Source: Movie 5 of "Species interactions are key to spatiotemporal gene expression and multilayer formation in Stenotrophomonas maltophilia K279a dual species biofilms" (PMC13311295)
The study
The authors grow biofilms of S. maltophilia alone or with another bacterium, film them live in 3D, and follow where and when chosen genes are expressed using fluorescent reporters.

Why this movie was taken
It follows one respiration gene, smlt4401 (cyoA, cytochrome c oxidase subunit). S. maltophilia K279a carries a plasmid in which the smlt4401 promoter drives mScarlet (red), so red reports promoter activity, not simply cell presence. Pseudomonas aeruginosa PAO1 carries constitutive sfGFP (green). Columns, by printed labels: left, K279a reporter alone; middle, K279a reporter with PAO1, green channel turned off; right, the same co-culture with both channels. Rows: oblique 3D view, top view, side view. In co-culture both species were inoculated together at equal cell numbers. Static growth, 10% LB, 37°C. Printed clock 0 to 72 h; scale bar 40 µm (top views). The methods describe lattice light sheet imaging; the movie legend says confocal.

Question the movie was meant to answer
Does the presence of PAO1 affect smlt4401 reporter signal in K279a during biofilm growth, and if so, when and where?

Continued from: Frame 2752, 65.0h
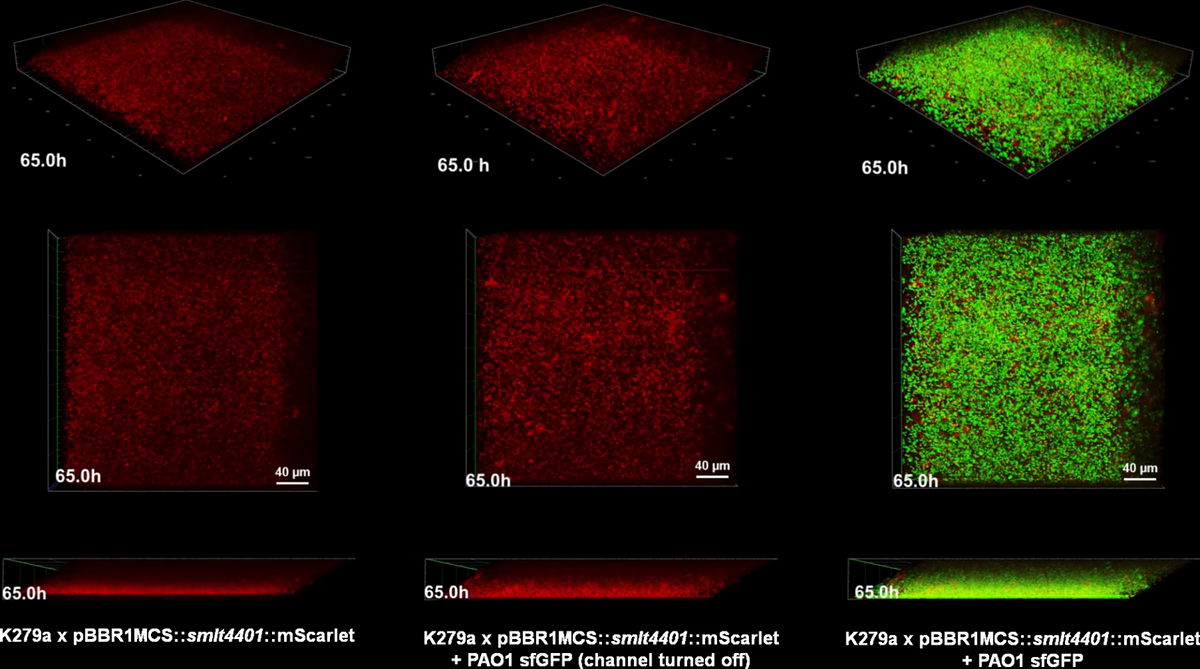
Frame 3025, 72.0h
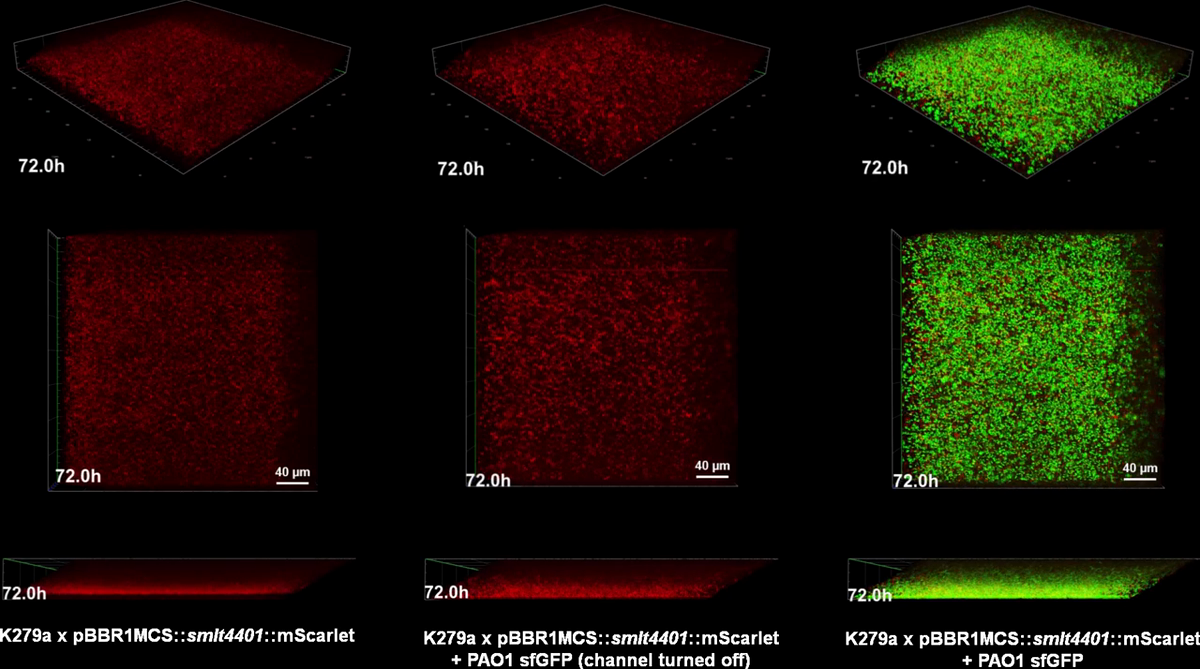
The mixed biofilm ends in coexistence, with PAO1 still dominant and both species slowly losing signal. The bright K279a clump at one margin strengthens again by 66–67.5 h, then shrinks, leaving only a small remnant at 72 h. Its weakening at 65 h was therefore not the lasting loss that rapid detachment would imply; gradual shedding or dispersal fits better. Aggregates at the opposite margin also fade. Smaller K279a groups remain throughout PAO1's carpet, which keeps its depth but dims and opens slightly, by roughly a tenth, so PAO1 does not expand as the clumps disappear.

Alone, K279a remains a thin lawn but also dims by roughly a tenth. The shared decline fits an ageing, unreplenished static culture, through starvation, cell loss or slower protein synthesis, better than one species displacing the other; accumulated bleaching could contribute.

The co-culture's base is now no brighter overall than that of K279a alone; its remaining reporter excess lies in coarser groups and a deeper layer. Across the movie, PAO1 is associated with delayed early signal, near-parity in the base at about 24 h, a clear excess peaking near 31–32 h, then a modest residual excess in height. Without a constitutive K279a marker, altered biomass and *cyoA* promoter output per cell remain inseparable.

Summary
*S. maltophilia* K279a and PAO1 share a surface where space, nutrients and probably oxygen limit growth; cyoA promoter output accumulates as stable mScarlet. Alone, K279a begins as sparse filaments, becomes a carpet of short cells by 3 h, brightens strongly from about 20 h to a peak at 24–24.5 h, falls back by 27 h, holds until about 44 h, then fades to a thin, fine-grained lawn. With PAO1, K279a's reporter starts as dim specks beneath PAO1's dominance. Its patches enlarge from about 3 h, match or slightly exceed monoculture's total by 9 h through added depth, and form a deeper mixed layer by 21 h. K279a-rich lobes rise by 27 h, then fragment, while the basal layer fills and brightens to a peak near 31–32 h. K279a's signal then fades and later breaks into clusters, while PAO1's base fills mainly from 38 to 45 h. From 47 h PAO1 dominates but changes little until all signals dim slightly after 65 h, and K279a persists in groups between its cells through 72 h. Division, adhesion, dispersal and competition probably drive these shifts; none was measured directly.

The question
The movie answers this partly. PAO1's presence is associated with changed reporter signal: lower at 0–2 h, then higher in total from about 6 h, by roughly 20–30% in the summed side view. The basal gap closes at about 24 h, when K279a alone is at least as bright. The excess is clearest at 30–32 h, about 1.5-fold, when K279a's basal layer is bright and continuous in co-culture but steady and dimmer alone, with raised lobes only in co-culture. It narrows by 44 h, and from 47 h the two bases are similar; the remaining excess, about a third, lies in coarser groups and added height. Lasting net suppression is not seen. Earlier work found smlt4401 strongly expressed in K279a–PAO1 biofilms but not strongly alone, with PAO1 outnumbering K279a at 24, 48 and 72 h [PMC10714729]. Fewer K279a cells carrying as much or more signal would point to higher output per cell, but cells were not counted here. Whether PAO1 changes cyoA promoter activity per cell therefore remains unanswered by this movie alone, because K279a has no constitutive marker. The co-culture columns also carry a higher diffuse background, and replication is not shown.

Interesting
1. The reporter is nearly absent from K279a beside PAO1 for the first 2–3 h. In a companion movie, constitutively labelled K279a with PAO1 shows filaments at 0 h and a fine carpet by 2 h. Low early cyoA output in cells that are already there could explain the lag; so could fewer attached cells in this run. The contrast is clear; its cause is uncertain. Both reporters in one strain, and replicate inocula, would test this.

2. K279a-rich lobes containing little PAO1 rise above the mixed base by 27 h, then fragment. Clonal growth on a PAO1 scaffold, or capture of preformed clumps, could build them. Their presence is fairly certain; their origin is not. Two differently tagged K279a strains, matrix staining and matrix-deficient PAO1 would distinguish these.

3. PAO1's base brightens within about an hour from 27 h, K279a's basal signal rises from 28.5 h, and K279a begins to fade after 32 h, before PAO1's main later expansion. Oxygen drawdown or respiratory inhibitors might first raise cyoA output and later limit K279a growth or mScarlet maturation. The order is clear; the mechanism is speculative. Oxygen sensors, PAO1 mutants lacking cyanide or quinolone N-oxides, and a second constitutive K279a reporter would test it.

